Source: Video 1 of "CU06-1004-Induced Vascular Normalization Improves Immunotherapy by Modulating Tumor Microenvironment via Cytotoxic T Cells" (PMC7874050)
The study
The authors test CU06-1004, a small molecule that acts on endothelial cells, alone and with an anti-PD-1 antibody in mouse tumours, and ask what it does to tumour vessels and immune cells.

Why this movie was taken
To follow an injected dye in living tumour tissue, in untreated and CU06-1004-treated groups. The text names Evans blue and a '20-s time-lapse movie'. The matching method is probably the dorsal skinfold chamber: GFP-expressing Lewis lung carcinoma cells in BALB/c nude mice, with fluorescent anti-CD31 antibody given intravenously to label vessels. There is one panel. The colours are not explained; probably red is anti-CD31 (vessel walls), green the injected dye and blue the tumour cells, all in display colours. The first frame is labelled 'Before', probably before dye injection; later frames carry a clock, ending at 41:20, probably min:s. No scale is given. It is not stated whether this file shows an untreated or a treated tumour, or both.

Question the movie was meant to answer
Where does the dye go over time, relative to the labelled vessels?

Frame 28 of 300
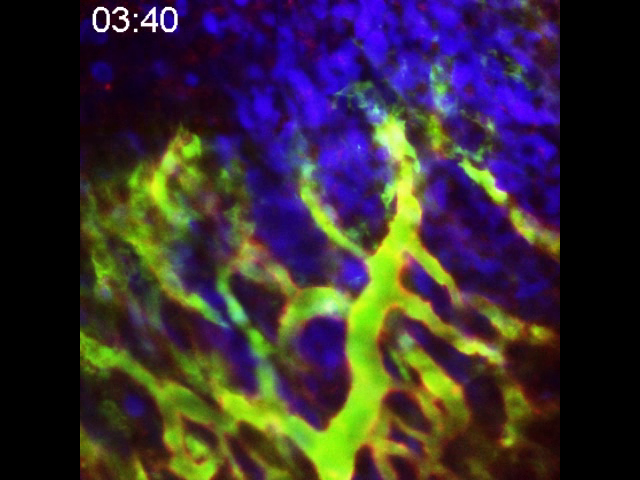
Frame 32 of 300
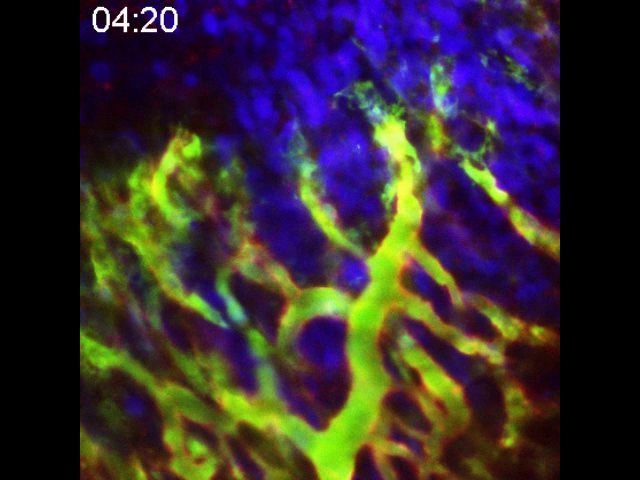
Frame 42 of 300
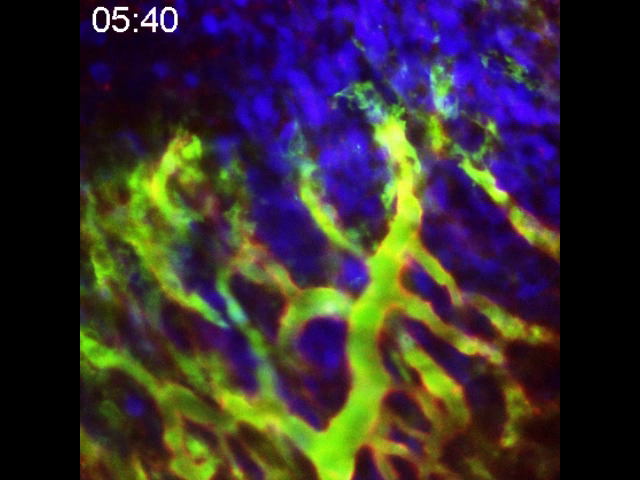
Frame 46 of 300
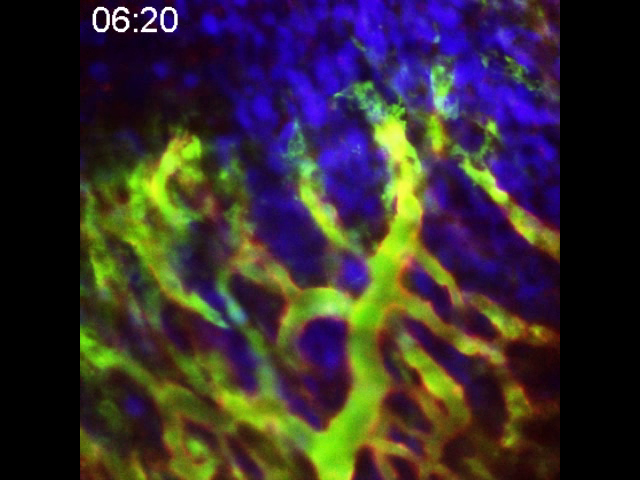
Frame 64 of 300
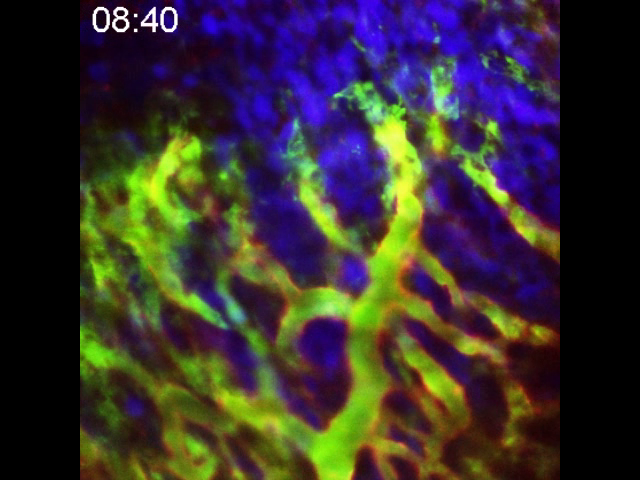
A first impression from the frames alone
A CD31-poor channel stays bright as labelled lumens dim: possible lymphatic or tumour-cell-lined channel. Seen: no clear CD31-labelled vessel occupies this course before injection. The channel is faint at 00:20, clear by 02:20, overlaps signal in the tumour-cell channel, has a beaded calibre, and stays bright to the end while the curved branch and middle trunk fade. Established: lymphatic endothelium can carry less CD31 than blood endothelium and can take up leaked protein-bound dye; tumour cells have been reported to line some blood channels. Inference: besides an unlabelled or out-of-focus blood vessel, this could be a lymphatic draining the leaky bed or a channel bordered by tumour cells. Against a lymphatic: the faint early signal and the apparent join to the left limb. Against any strong reading: it brightens and fades with the depth jumps.

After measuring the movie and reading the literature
Weakly labelled tumour channel, probably a small blood vessel
A thin, poorly labelled channel in a mouse tumour fills with injected dye within minutes and stays bright longer than most nearby vessels; it is most likely a small blood vessel that filled slowly while the focus shifted towards it, but a lymphatic cannot be ruled out from one plane.

The test that would settle the vessel type, a z-stack or second bolus, does not exist in this movie. What follows ranks explanations for one channel in one movie.

SEEN. A narrow beaded channel keeps its course in 123-124 of 125 dyed images, failing only at 00:00 or 00:20. Before dye it has almost no CD31: a faint ridge on 1 of 3 segments, none on the other two. Late residual red is near zero on upper and middle, while the trunk wall keeps a clear signal. It stays bright: only 26, 62 and 1 of 334 vessel tiles hold their dye as well as the upper, middle and lower segments. The first reader was right that this is unusual, and a comparison with the trunk base alone (1.01) had misled me.

TIMING. A lymphatic fed by local leakage should lag behind it. The lower segment has dye at 00:00 and by 00:20 leads 294 of 314 leak tiles. The upper and middle do not: they lead 160 and 109 at 00:20, and 195 and 232 at 01:20. All three lead 292-301 of 314 only at 01:40, when brightness jumps in the trunk as well. Labelled vessels were full at 00:20, so two segments fill slowly. Dark tissue beside them at 00:20-00:40 still argues for dye arriving along the tube rather than from its surroundings. This favours a blood microvessel with slow filling but is weaker than a first-pass proof.

DEPTH. Brightness follows the trunk (r=0.83-0.95), less the curved branch (0.18-0.49), while the blue pattern changes and the lower segment sharpens. A slow focus shift is therefore likely and can explain part of the brightening and persistence. Its share is not measured; slow flow and wall-held dye are untested.

ELSEWHERE. In Video 2, 1 examined segment has little pre-dye red (40 against 37), early dye and blood-cell-like shadows. It shows that a poorly labelled, probably blood-carrying segment can occur.

PAPER. Text, supplement legends and Figures 2 and 6 do not mention the channel; Figure S3 images could not be opened. The nearest opened paper fills tumour microvessels within about 2 s and needs intradermal dye for lymphatics; CD31-negative perfused channels are also reported.

I conclude: probably a weakly labelled blood microvessel (0.72); cleft 0.12, lymphatic 0.10, tumour-lined channel 0.06. The lymphatic and tumour-lined readings have no positive support but are not excluded.

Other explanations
1. Lymphatic taking up leaked dye (about 0.10). For: little CD31, beaded, filling slower than labelled vessels, bright late. Against: lower segment dyed by 00:20; all three lead the leak by 01:40; faint CD31 ridge above, although lymphatic endothelium can carry weak CD31. A lymphatic fed by earlier leakage outside the field is not excluded.
2. Perivascular or interstitial cleft filled by leaked dye (about 0.12). For: late/middle ratios near leaked dye (1.12), slow filling of two segments. Against: sharp narrow tube, lower segment early.
3. Tumour-cell-lined channel (about 0.06). For: low CD31, elongated blue strands beside it late. Against: ridge on one segment; strands are beside it, no blue wall seen; legend calls blue DAPI while Methods describe GFP tumour cells.
4. Noise or display artefact: rejected, course kept in 123-124 of 125 images.

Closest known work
Nearest opened: PMC8426228 (passages): tumour window chamber; an intravenous dye bolus reaches most tumour vessels about 2 s after the supplying artery; lymphatics shown by intradermal dye. Same: tumour microvessels filled by blood-borne dye. Differs: no CD31 label. Its 2-s filling contrasts with the slow filling here. Left as new: one slow, CD31-poor, dye-retaining channel of unproven type.
PMC5105153 (passages): macrophage-lined tumour channels fill with intravenous dextran; lining identified there, not here.
PMC7056883 (passages): review of CD31-negative, dye-perfused tumour-cell channels; stains there, none here.
PMC1420324 (passages): intravenous lectin labels only accessible tumour vessels; different label.
PMC12524179 (passages): dorsal-chamber leakage; nothing on unlabelled channels.
Searches: checks.

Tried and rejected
My first claim that the whole channel fills ahead of the leak used one leak box and the 02:00 image; with 314 tiles it holds for 1 of 3 segments at 00:20. My first claim that persistence is not special rested on the trunk base; 334 tiles refute it. Red after dye as a CD31 readout: red rises with green, r=0.82-0.95. Early red subtraction: negative even in the labelled trunk. Early edge sharpness: dominated by a neighbouring vessel. Automatic Video 2 objects: many are labelled vessels or clock text, so one segment is used. The 'leak' tiles may include vessels below focus, which would make the leak look early.

